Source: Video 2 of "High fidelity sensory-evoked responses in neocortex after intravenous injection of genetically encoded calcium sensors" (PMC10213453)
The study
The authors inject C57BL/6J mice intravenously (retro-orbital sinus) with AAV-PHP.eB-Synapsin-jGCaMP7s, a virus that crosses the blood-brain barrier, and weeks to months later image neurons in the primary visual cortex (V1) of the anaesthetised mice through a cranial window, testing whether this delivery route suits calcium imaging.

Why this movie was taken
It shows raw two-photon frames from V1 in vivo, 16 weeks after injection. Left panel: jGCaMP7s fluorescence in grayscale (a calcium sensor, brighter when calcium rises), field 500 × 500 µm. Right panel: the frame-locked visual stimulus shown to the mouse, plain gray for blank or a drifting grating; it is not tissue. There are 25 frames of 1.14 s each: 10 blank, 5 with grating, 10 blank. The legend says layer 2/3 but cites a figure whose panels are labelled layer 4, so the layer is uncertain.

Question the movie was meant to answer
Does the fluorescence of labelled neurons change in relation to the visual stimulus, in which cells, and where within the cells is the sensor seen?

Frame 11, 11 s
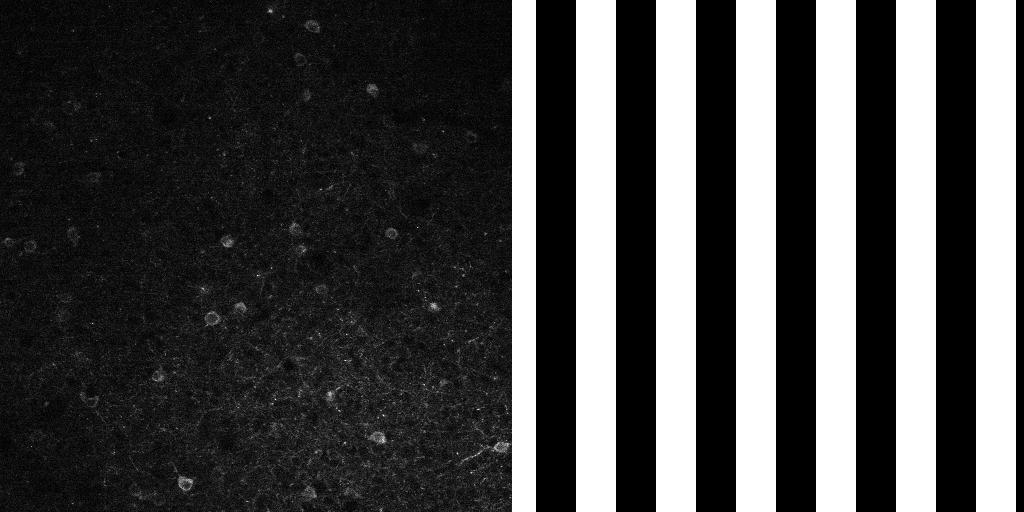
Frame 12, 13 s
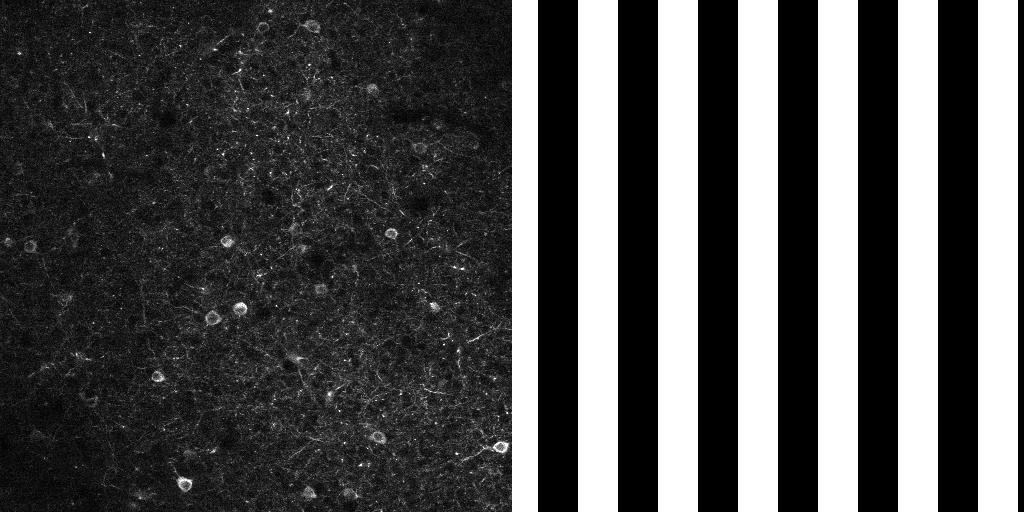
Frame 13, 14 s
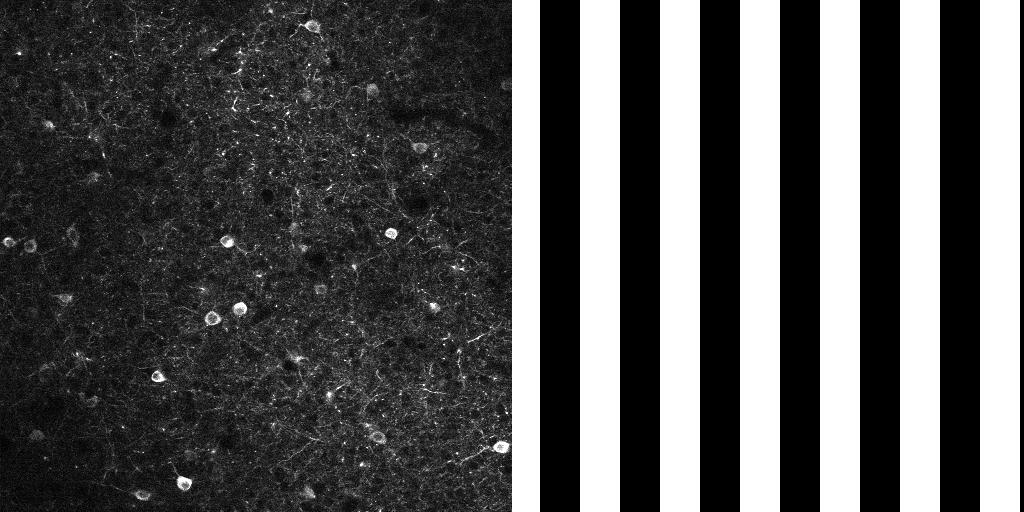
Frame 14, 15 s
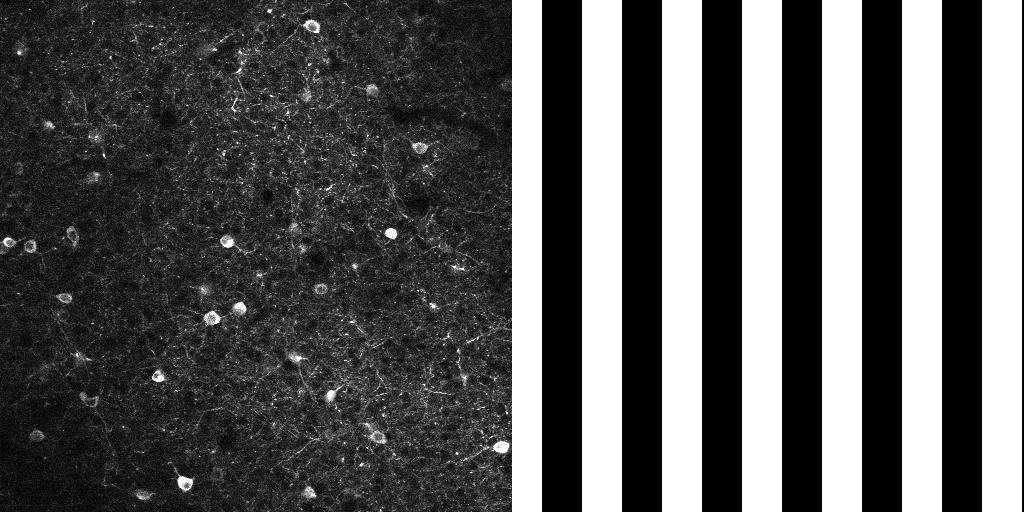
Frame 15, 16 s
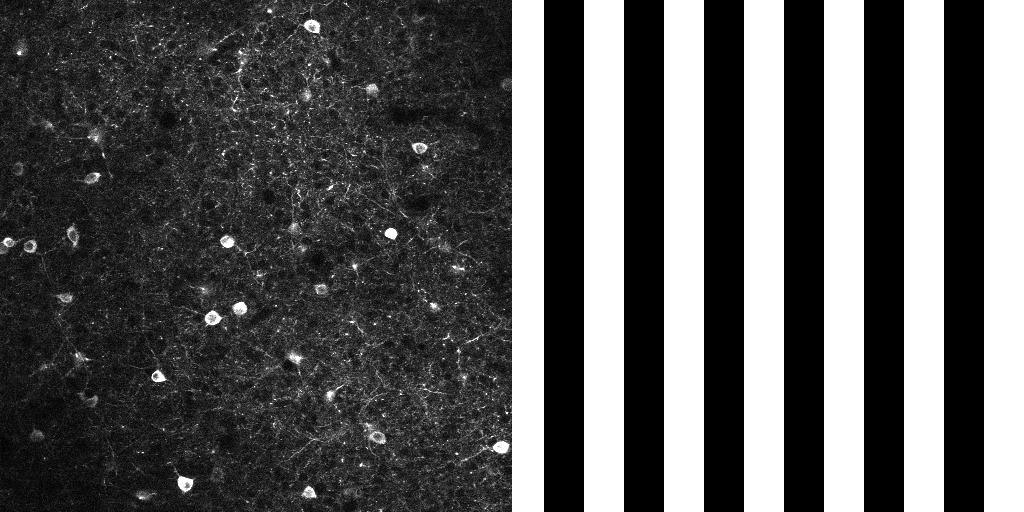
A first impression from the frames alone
A neuron's calcium response is delayed by several seconds and peaks after the grating ends. Seen: the ring does not rise above its surroundings in frames 11-13, climbs from frame 14-15, peaks around frames 17-18 on blank screen, and holds to about frame 21. The lower-right-edge neuron lies in nearly the same scan row and is already strongly driven in frame 11, so scan timing cannot explain the difference. The ring keeps its position and dark nucleus, which argues against a large depth shift. Inference: it may be an offset-responsive or rebound cell, a cell released from early inhibition, or one recruited late through the local circuit. Weak drive with slow accumulation is the simple alternative, but it explains a peak after offset less well.

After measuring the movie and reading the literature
Slow, long-lasting neuron response outlasts the grating
In the single trial shown, one bright nerve cell in mouse visual cortex brightened more slowly and stayed bright longer than most of 29 measured cells, but its apparent early silence depends on how surrounding glow is subtracted, and a saturating sensor can largely explain the long hold.

The decisive tests, repeated trials, gratings of other lengths and spike recording, cannot be run here. What follows concerns one cell in one trial, compared with 28 others in the same field.

When the grating appears, most labelled neurons brighten within a few frames. The ring-shaped cell at lower right is slower. With all surrounding glow subtracted it is flat in frames 11-13, rises from 14, peaks at 17-18 and holds to 21, while the edge cell on nearly the same scan row rises at once. The image is stable, the ring keeps its shape, and unclipped pixels agree.

The early silence is uncertain. The tissue between cells lights up strongly at onset, and unlabelled dark spots pick up about 60% of it. Corrected by that amount, the ring shows a small early signal, 13% of peak, but only 1.0, 2.1 and 2.7 baseline deviations in the three frames; at 80% it vanishes. A V1 imaging paper used the same 0.6 and warned that 0.8 creates false peak delays. Depending on the correction, the ring ranks between 7th and 2nd latest of 29 to half-rise. At 60% it lags the median by about 1.4 s, and over half its rise is complete before the grating ends. Peaking at frame 16 or later is ordinary: 20-23 of 29 cells do.

The long hold survives every correction. The ring keeps 80-94% of its peak at frames 19-21, first or second of 29, and 3 of 29 cells keep at least 75% for corrections of 0.4 to 1. Does that require firing after the grating? With a linear sensor, yes: grating-only drive fits the ring worst of all cells (R² 0.50). But that model also falls below 0.90 for 17 of 29 cells. Allowing the readout to saturate, grating-only drive reaches 0.94 for the ring; drive extended to frame 21 reaches 0.98 with more free terms. The ring's high baseline and small relative change fit partial saturation, although the edge cell grows brighter and falls sooner.

An offset or rebound cell is less likely, because the rise starts two frames before offset. A chance event is possible: the ring also flickers to 18% of its peak on blank screen.

The paper shows the cell in Fig. 4D without a trace, plots other late-peaking cells in Fig. 3B,C, and calls the sensor's response sustained. Fig. 1 and the supplements add nothing on timing; the other movie is static.

Verdict: a real, slow and prolonged signal of an ordinary kind. Its cause is untested.

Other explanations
1. Slow build plus real firing that outlasts the grating by several frames (about 0.25). For: linear model with drive to f21, R² 0.98, with the last frames decaying at tau about 2.9. Against: not required once the readout may saturate (0.94). Not separable without spikes.
2. Offset or rebound response, or release from early inhibition (about 0.10). For: a second step at f15→16 and a plateau on blank screen; no early rise if k≥0.8. Against: rise at f14, two frames before offset; raw signal never dips in f11-13. One grating duration cannot separate the two clocks.
3. Single-trial coincidence or network event (about 0.12). For: no repeat; Fig. 4E neuron 3, same field, shows single-trial peaks outside the grating; the ring itself rises to 18% of its peak at f7 on blank. Against: 0 of 261 blank cell-frames passed 20% of evoked peak, but that threshold just excludes the ring's f7, so this is weak.
4. Pure artefact: drift, focus, clipping, scan timing (about 0.03). Position, shape and unclipped pixels argue against it. The no-early-rise part alone is plausibly a subtraction effect.

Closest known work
Nearest: PMC5519560 (opened, passages): neuropil in mouse V1 with gratings, OGB and GCaMP6s. Same: contamination scale about 0.6, as measured here, and a warning that 0.8 produces prolonged, non-physiological delays of the response peak. Differs: no account of one long-hold cell in the passages read.
PMC10213453 (opened): same field and sensor; plots late-peaking cells (Fig. 3B,C), not this one.
PMC4537103 (opened, passages): awake V1 late reactivation 0.4-2 s after 17-50 ms grating flashes, not evident in LFP with flashes over 200 ms. Same: activity after the stimulus. Differs: awake, brief flash, its own duration limit argues against it here.
PMC12369306 (opened, passages): rebound after optogenetic inhibition in anaesthetised V1; many cells show effects lasting over 500 ms. Differs: light-driven.
PMC11039481 (search abstract only): delayed responses to illusory gratings; different stimulus.
Left as new: only that this one cell, with two companions of 29, holds its signal for about 5-6 s after a 6 s grating in one trial.

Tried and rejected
First crop showed the wrong rows. Cytoplasm minus nucleus suggested a rise from f12, but the nucleus has 25 pixels and is noisy; not relied on. Nucleus-to-cytoplasm ratio as a focus test is noisy (0.51-0.90 in f1-10, 0.51-0.73 in f16-21), so it neither shows nor rules out a small focus shift. My earlier inference that the plateau needed firing after offset was weakened: a saturating readout explains most of it. Full-surround subtraction is not used as the main measure because dark spots leak about 0.6. Searches for grating-offset cells in mouse V1 gave no direct match.

